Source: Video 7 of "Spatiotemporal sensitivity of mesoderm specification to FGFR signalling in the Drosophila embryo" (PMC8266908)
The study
The authors built Opto-htl, a light-activated form of the FGF receptor Heartless (its cytoplasmic part fused to CRY2-mCherry and anchored to the membrane). Blue 488 nm light clusters it and switches on signalling without ligand. They use it to ask how the amount, place and timing of signalling affect mesoderm-derived tissues such as heart and muscle.

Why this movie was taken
It follows the heart cells in a living twi::Gal4>hand::GFP;Opto-htl embryo, illuminated with a 488 nm laser from late stage 10 to early stage 13, then filmed on a light-sheet microscope up to about stage 16. Dorsal view, single panel. Green: hand::GFP, in all heart cells and the adjacent visceral mesoderm. Red: probably mCherry on Opto-htl, driven in the mesoderm (not stated for this movie). Frame interval is not given; the printed clock and scale bar label are too small to read reliably. Control and dark-kept embryos were filmed separately.

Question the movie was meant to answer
After this illumination, how do the GFP-positive cells move over time, and how are they arranged, in number and position, on the two sides of the embryo?

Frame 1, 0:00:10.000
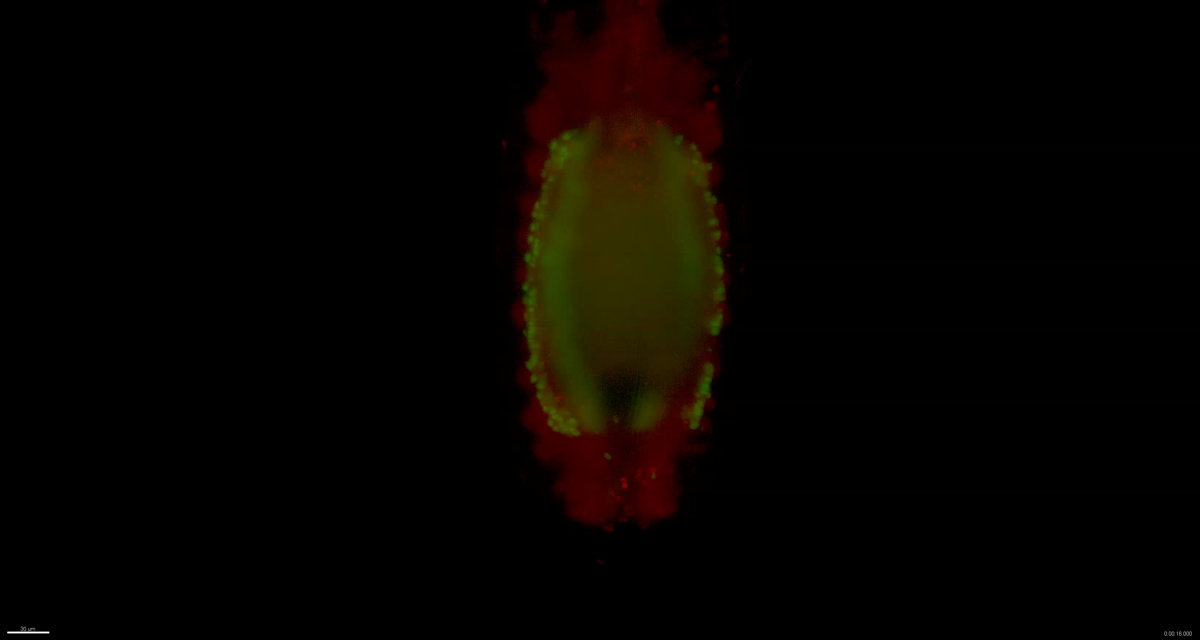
The heart precursors of this embryo sit as two separate rows, one on each flank, before they meet to build the dorsal vessel. Normally the ligands Pyramus and Thisbe activate Heartless, which guides mesoderm spreading and, through Ras/MAPK, helps specify dorsal cardiac and muscle progenitors. Cardioblasts, with pericardial cells alongside, then travel to the dorsal midline as the epidermis closes, and matching rows pair into a tube. Here Opto-htl was clustered by light across the specification window, without needing ligand, so the movie asks whether excess signalling changes how many heart cells form and whether they still align and migrate. GFP excitation may also keep re-activating it.

The hand::GFP cells border a wide open dorsal region, probably amnioserosa over yolk, which suggests germ band retraction is done and closure is not, roughly stage 13–14. Already the sides differ: one row is nearly continuous and several cells thick at its presumed posterior end, while the other is sparser, with a clear break before its posterior group. The side view of the same embryo at this clock time shows the break empty at depth too, so cells lying deeper do not explain it; missing cells, displaced cells or late reporter onset could. The diffuse inner GFP bands are probably visceral mesoderm around the gut. The presumed Opto-htl mCherry fills segmental lobes outside the rows, consistent with body-wall mesoderm.

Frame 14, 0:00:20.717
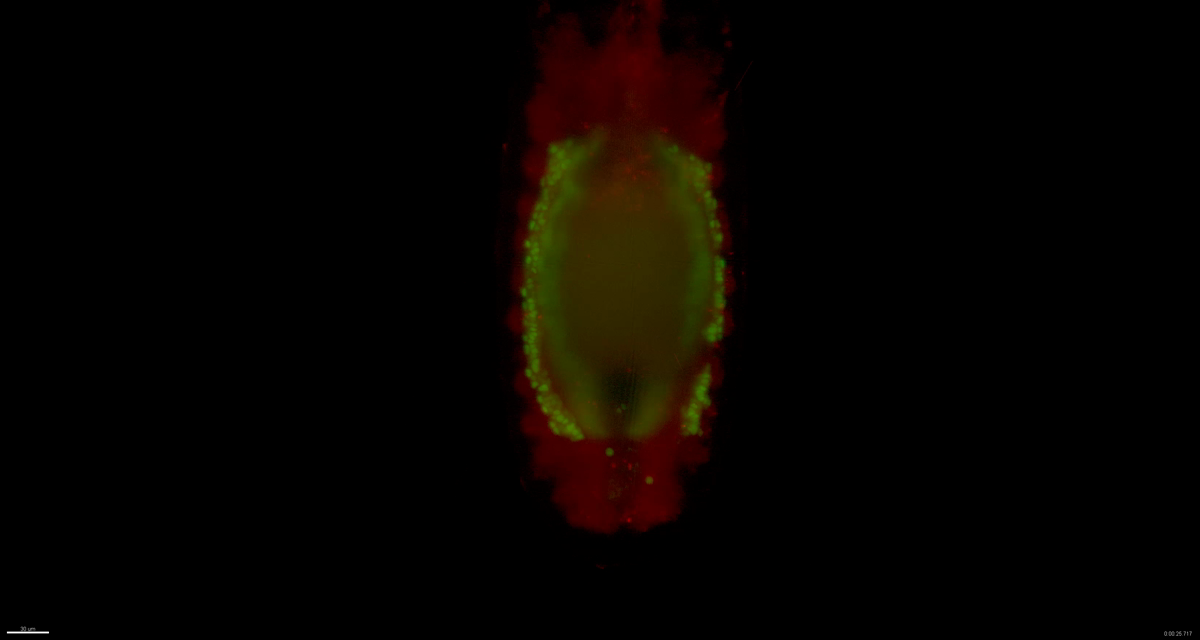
The heart cells are still consolidating their two rows rather than closing on each other: the rows stay on the flanks, about as far apart as before, so midline migration has not visibly begun. Individual hand::GFP cells now stand out more brightly, and both rows look fuller, with two or more cells abreast along much of the denser side and in the other side's posterior group. This probably reflects accumulating GFP and cells settling into cardioblast and pericardial files. No divisions are resolved, so it is not evidence that more heart cells are being made.

The sparser row keeps its break at much the same width, about two-thirds of a body segment, while its neighbours brighten and no cell lights up inside it. That weakens slow reporter onset as an explanation, leaving missing or displaced cells. The diffuse GFP bands, probably visceral mesoderm, have become slimmer and lie closer to the heart rows, while near the posterior midline they look more evenly matched, consistent with gut remodelling around the yolk.

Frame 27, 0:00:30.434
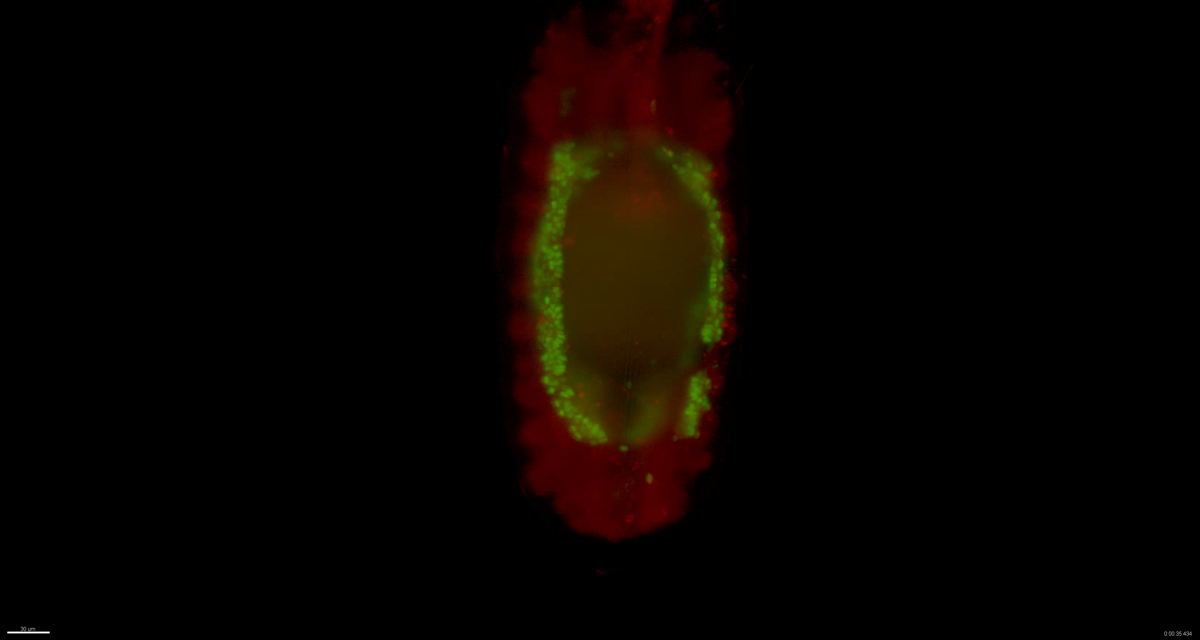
Dorsal migration has now begun, but unevenly. The fuller heart row has moved inward along most of its length and its posterior tip approaches the midline, while the sparser row has hardly shifted. A slight roll of the embryo could exaggerate this difference, since posterior midline cells drift the same way. The space between the rows has nonetheless narrowed, so roll alone is not enough. In normal embryos, cardioblasts advance with the dorsal epidermis as it closes over the contracting amnioserosa, and also make their own protrusions; that is probably the drive here.

The moving row is broader, with several hand::GFP cells abreast. It now lies medial to much of its diffuse GFP band, consistent with heart cells passing over the gut's visceral mesoderm. The broadening could be extra heart cells, or flank cells coming into view.

The other row's break keeps its width and no neighbours fill it, which again favours missing or displaced cells over a delay. Whether the light caused this needs the controls.

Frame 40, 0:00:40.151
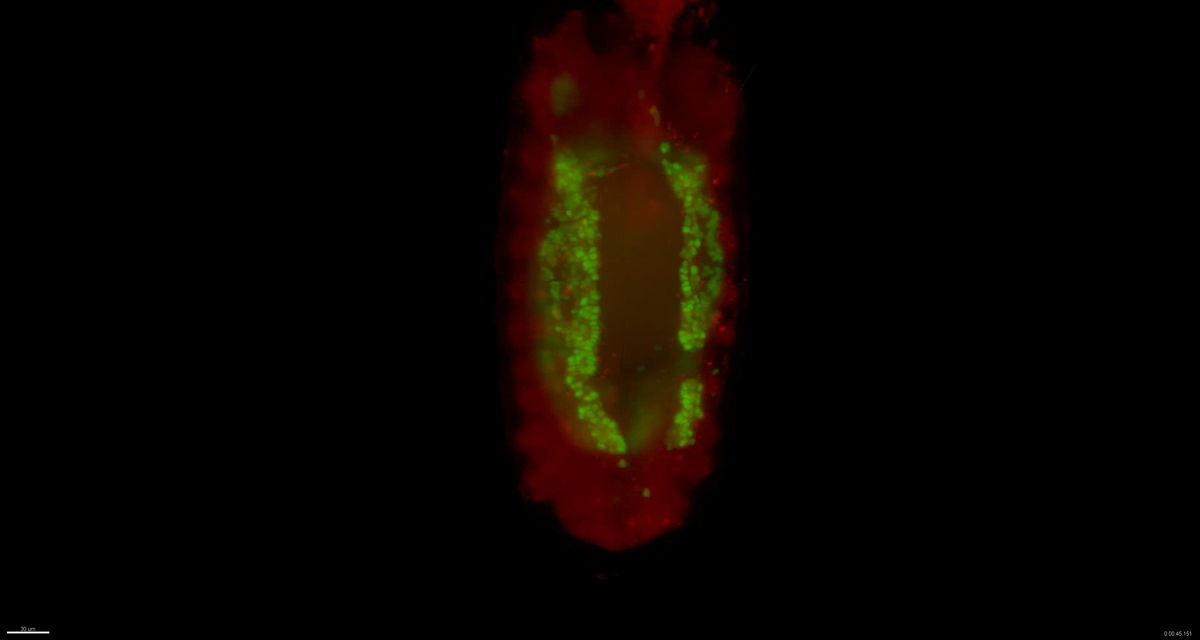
Both heart rows are now migrating toward the midline. They advance from opposite flanks and cut the space between them by roughly 40%, which embryo roll cannot explain. The sparser row was therefore late rather than unable to move, although its posterior group advances less. Each row's medial edge has straightened along the trunk, as expected if cardioblasts align behind the advancing epidermis while the amnioserosa contracts, though neither tissue is labelled.

As the rows move in, a dimmer, looser population of hand::GFP cells resolves lateral to each, separated by dark gaps. These are probably visceral mesoderm over the midgut, so part of the earlier broadening was likely this layer rather than extra heart cells; lagging pericardial cells remain possible. The fuller row itself still looks several cells thick, so surplus heart cells are not excluded.

The sparser row carries its break inward almost unchanged. Its cells migrate as two separate groups without filling the gap, making a lasting local deficit or misplacement more likely.

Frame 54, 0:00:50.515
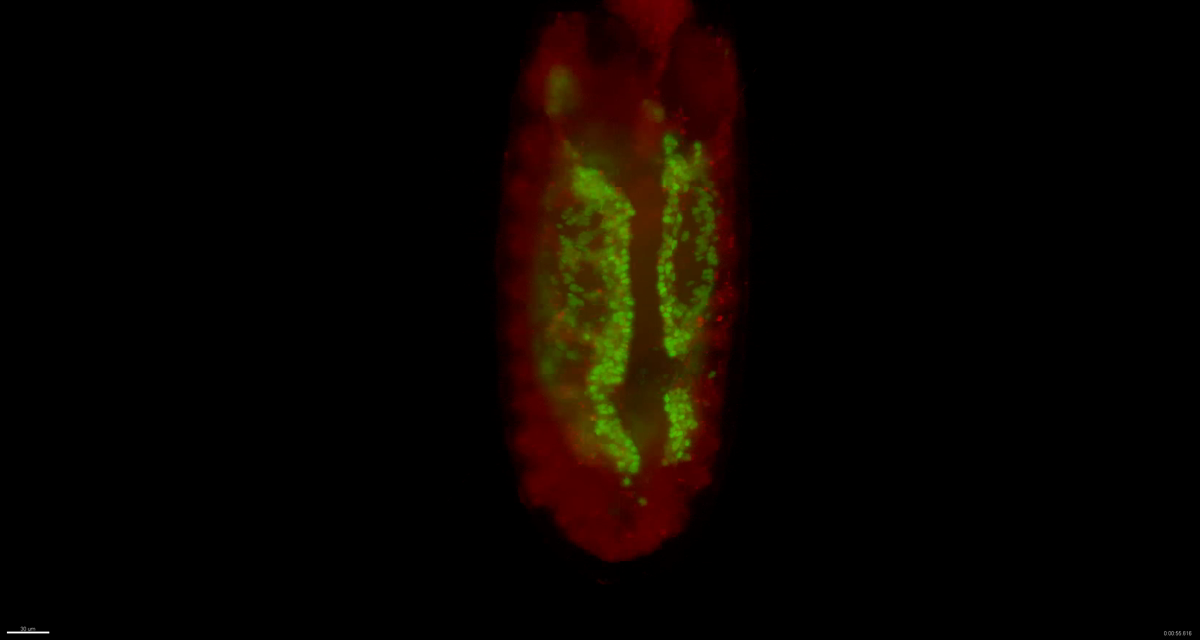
Dorsal closure of the heart is now well advanced: the two rows keep migrating at a fairly steady pace, and the trunk gap shrinks to roughly a third of its previous width, though no cells have yet paired. The medial files stay coherent, suggesting that cardioblasts remain adhered and move as a sheet edge, probably with the closing epidermis. The posterior parts lag. The fuller row now bends sharply where its posterior section trails, roughly level with the opposite row's break.

As the heart cells advance, they pull clear of the dimmer, scattered lateral cells, which stay behind. This supports a separate layer, probably visceral mesoderm. With that overlap gone, the sparser row is only one or two cells wide in mid-trunk, while the fuller row is still several abreast, pointing to unequal heart-cell numbers or packing.

The break persists, and its posterior group barely moves inward, so these opposing rows may meet without matching partners there.

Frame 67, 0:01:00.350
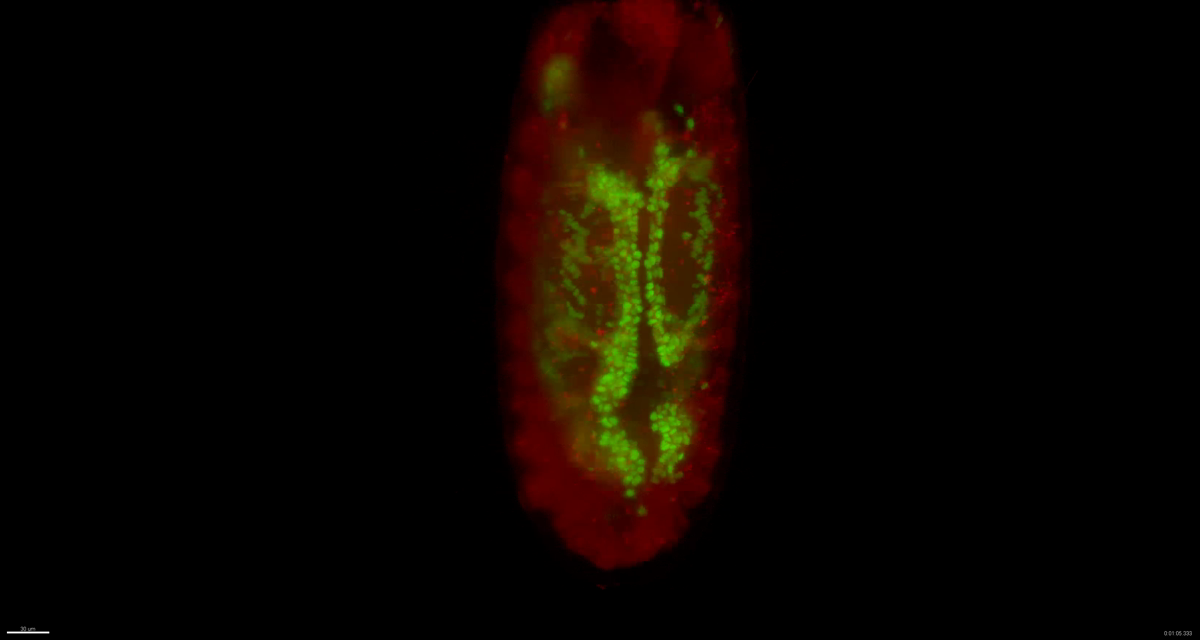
The two heart rows have almost met: in the anterior and middle trunk their medial files now face each other across a slit about one cell wide or less, after steady inward migration. In normal embryos, matched cardioblasts next make contact through protrusions and seal into a tube, but pairing is not resolved here.

The sparser row's posterior group, previously lagging, has now moved inward and almost reaches the opposite row at the rear. Closing from both ends leaves an opening between them, where the fuller row bends outward and the other row has its break. That break has widened slightly as the posterior group rounds into a compact clump, probably because its cells keep cohering without anterior neighbours to hold them in file.

Mid-trunk, the sparser row is nearly single file, while the fuller row narrows to two or three cells but stays thick near its bend. The imbalance therefore looks strongest posteriorly, from excess cells or crowding.

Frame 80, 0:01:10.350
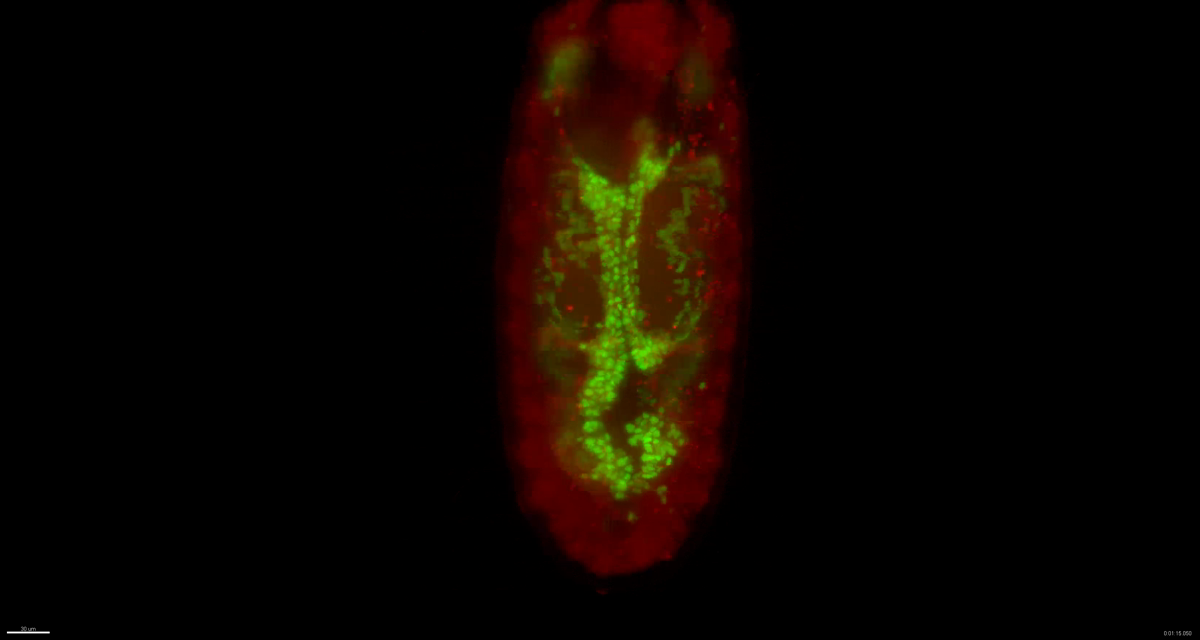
The two heart rows have now met at the midline along the anterior and middle trunk. The slit narrows first, then the medial files settle side by side with only a hairline dark seam left. In normal embryos this is when opposing cardioblasts adhere and begin enclosing a lumen; membranes are unlabelled, so the seam cannot be called one. The front ends still diverge into thickened arms, perhaps including lymph gland cells, which also express Hand.

Posteriorly, the clump's rear end reaches the fuller row, leaving an opening bordered by hand::GFP cells on all but one side. On that side the break, slightly wider than before, still separates the clump from the compact end of the sparser anterior row. Opposite it, the fuller row stays bowed outward, probably because it lacks partners to pair with. Local cell loss or displacement thus seems to become a local failure of the rows to pair, although migration itself works.

The dim lateral cells are now elongated and sit as separate nuclei along curved paths on both flanks, consistent with visceral muscle over a remodelling midgut.

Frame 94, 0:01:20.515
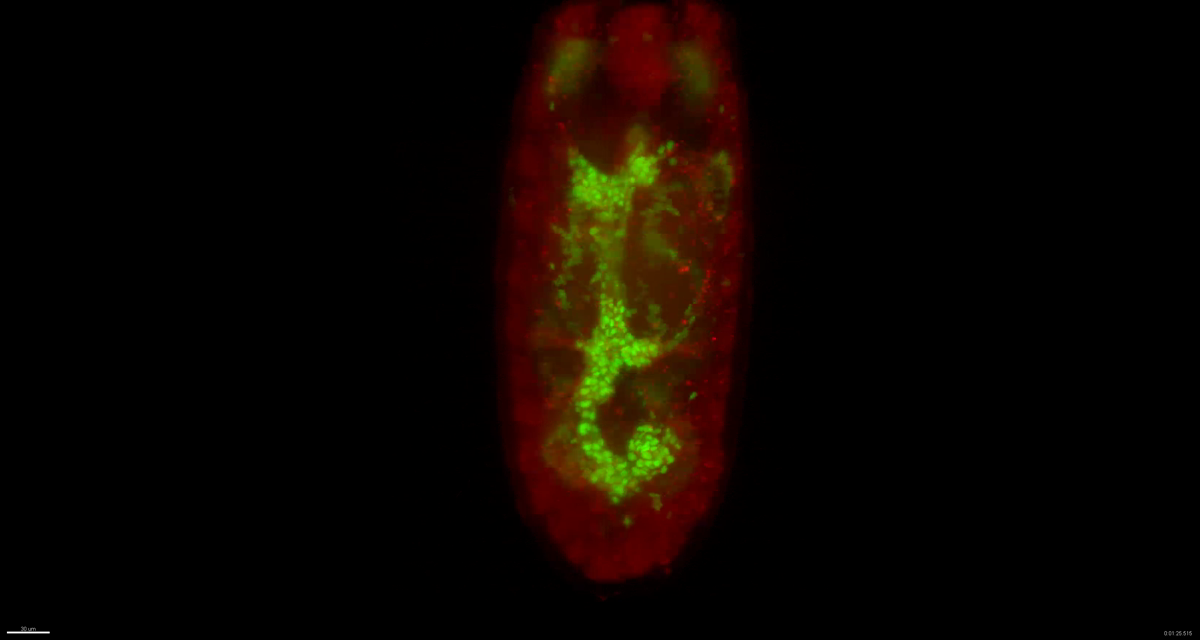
The heart rows are consolidating into one midline cord, while the posterior defect is becoming fixed. At the rear of the joined trunk the opposing cells close their remaining slit into a single mass, and the front arms thicken and join across the midline. Between them the hand::GFP strip narrows and its nuclei blur progressively into a smooth, dim band, while nuclei in front and behind stay crisp. Cells have not clearly been lost: this stretch probably left the sharply imaged depth, by sinking or by bulging outward, perhaps as the gut reshapes, so tube formation there cannot be judged.

Posteriorly, the clump tightens and its base merges with the fuller row, leaving an open hook. The break widens clearly, by about a third to a half, as cells on either side pack into their own groups rather than bridging it. Cohesion without local partners probably now stabilises the gap.

The dim lateral cells become sparser and more diffuse, and a transverse indentation flanks the rear junction, consistent with a midgut constriction.

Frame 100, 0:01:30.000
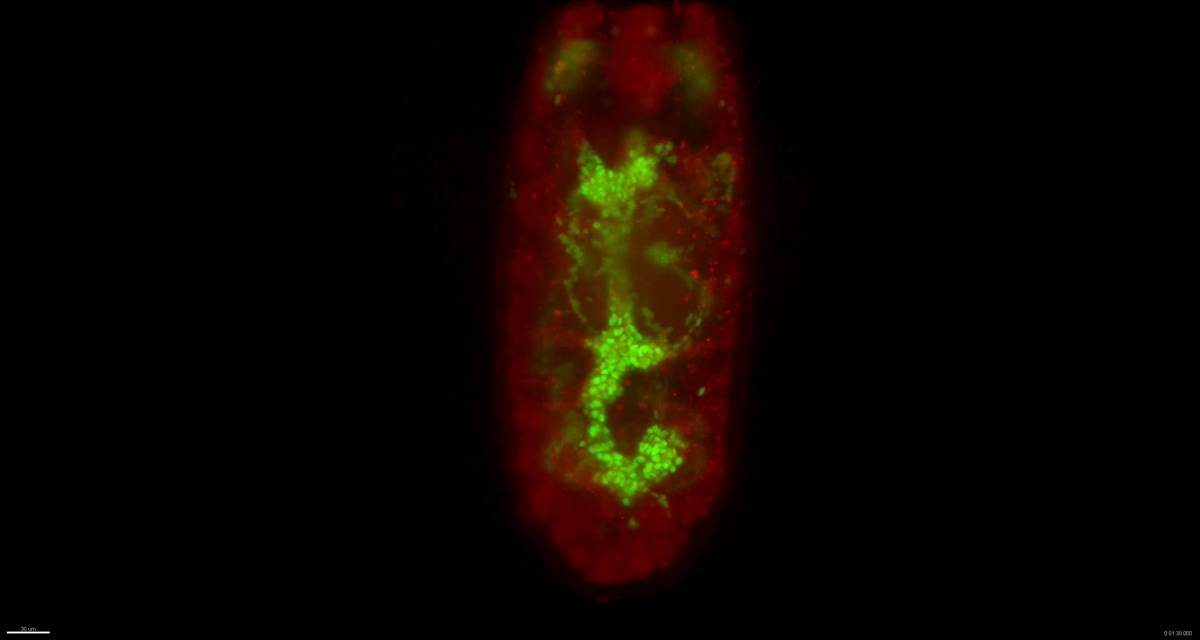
The heart makes no large rearrangement in this last interval, which is under half as long as the earlier ones, while the gut beneath it keeps remodelling. The dim lateral cells, scattered before, now lie along smooth arcs that bow outward on both sides of the mid-trunk and converge on the rear heart junction. This fits visceral muscle stretched around rounded midgut chambers, with a constriction at the junction. It also supports a gut origin for these cells over lagging pericardial cells. The heart stretch above blurs further, so the bulging gut may be displacing it, but loss of cells there cannot be excluded.

The front heart mass compacts slightly. Posteriorly, the clump broadens where it joins the fuller row and points its free end forward, and the break neither closes nor widens. The bowed row opposite still has no partners, so the defect looks stable over this short time.

Opto-htl mCherry puncta dot the flanks: possibly receptor clusters, or haemocytes carrying debris. Their apparent jump in number here mostly follows video compression, so it should not be read as a burst of receptor clustering.

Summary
Heartless signalling normally helps mesoderm spread and, through Ras/MAPK, supports specification of heart progenitors; cardioblasts then ride and crawl with the closing epidermis to pair dorsally. Here Opto-htl was light-activated during specification, and the movie shows the later assembly. Times are the printed clock, which runs from 0:16 to 1:30 (the frame labels before the last read about 5 too low); they are not developmental time.

At 0:16 the hand::GFP cells form two flank rows, one nearly continuous and one sparser with a posterior break. They brighten by 0:26 without migrating. The fuller row moves inward by 0:35, and both rows advance by 0:45. At 0:56 dim lateral cells, probably visceral mesoderm, are left behind. The anterior and middle rows nearly meet at 1:05 and lie together at 1:15, while the posterior group rounds up and joins the opposite row only at its rear. By 1:25–1:30 the break has widened and the posterior heart is an open hook, the mid-trunk heart blurs, and the gut forms rounded chambers. Migration therefore works, but posterior alignment fails.

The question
The movie answers this partly. It clearly shows both rows migrating to the midline (0:35–1:15), with the sparser row starting later. The arrangement is asymmetric: one row stays continuous and several cells thick, especially posteriorly, while the other is one or two cells wide mid-trunk at 0:56 and keeps its break from 0:16 to 1:30. The break starts at about two-thirds of a segment, holds until about 0:56, then nearly doubles by 1:25. The rows meet anteriorly and mid-trunk but leave a posterior opening.

Numbers are only partly settled. Side views of the same embryo show the break empty at depth, so it is real, and suggest fewer cells in that row: roughly 40 resolvable nuclei against 60 at 0:16, but about 50 against 60 by 0:26, so late brightening explains some of the difference. Overlapping nuclei make these counts approximate, and hand::GFP does not separate cardioblasts from pericardial cells. Excess cells in the fuller row are possible but unproven. The control embryo's rows, and the part of the dark-kept embryo that was imaged, stay continuous and pair along their length, which points toward illumination; with one embryo filmed per condition, that remains suggestive.

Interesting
First, the cells beside the break never fill it; the posterior group rounds up while the unpartnered row opposite stays bowed (1:05–1:30). Cohesion may outweigh gap filling, and contact with partners may straighten a row. In normal embryos opposing cardioblasts align through filopodia and type-specific adhesion (PMC11947472). The observation is firm, the mechanism a guess. Ablating a few cardioblasts in unactivated embryos, with membranes labelled, would test it.

Second, a gap is not the obvious result of extra signalling: activated Heartless expands Eve-positive pericardial cells (PMC3634451), whereas blocking its late function leaves hemisegments without heart cells (PMC4725337). Light may therefore have disturbed where signalling occurred, or shifted cells between fates, or unevenly lit the two flanks. My confidence is low: chance cell loss also fits, and a dose gradient alone poorly explains a discrete break. Illuminating many embryos from opposite sides, then counting Tinman- and Mef2-positive cells and measuring dpERK, would test it.

Third, the mid-trunk heart blurs as the lateral cells become arcs around rounded gut chambers (1:25–1:30). The control heart stays sharp over its own rounded chambers, so gut rounding alone need not do this. The gut may be displacing the heart here, but my confidence is low; the side views end before this time, and cell loss remains possible. Deeper optical sections and blocking midgut constriction would distinguish these.

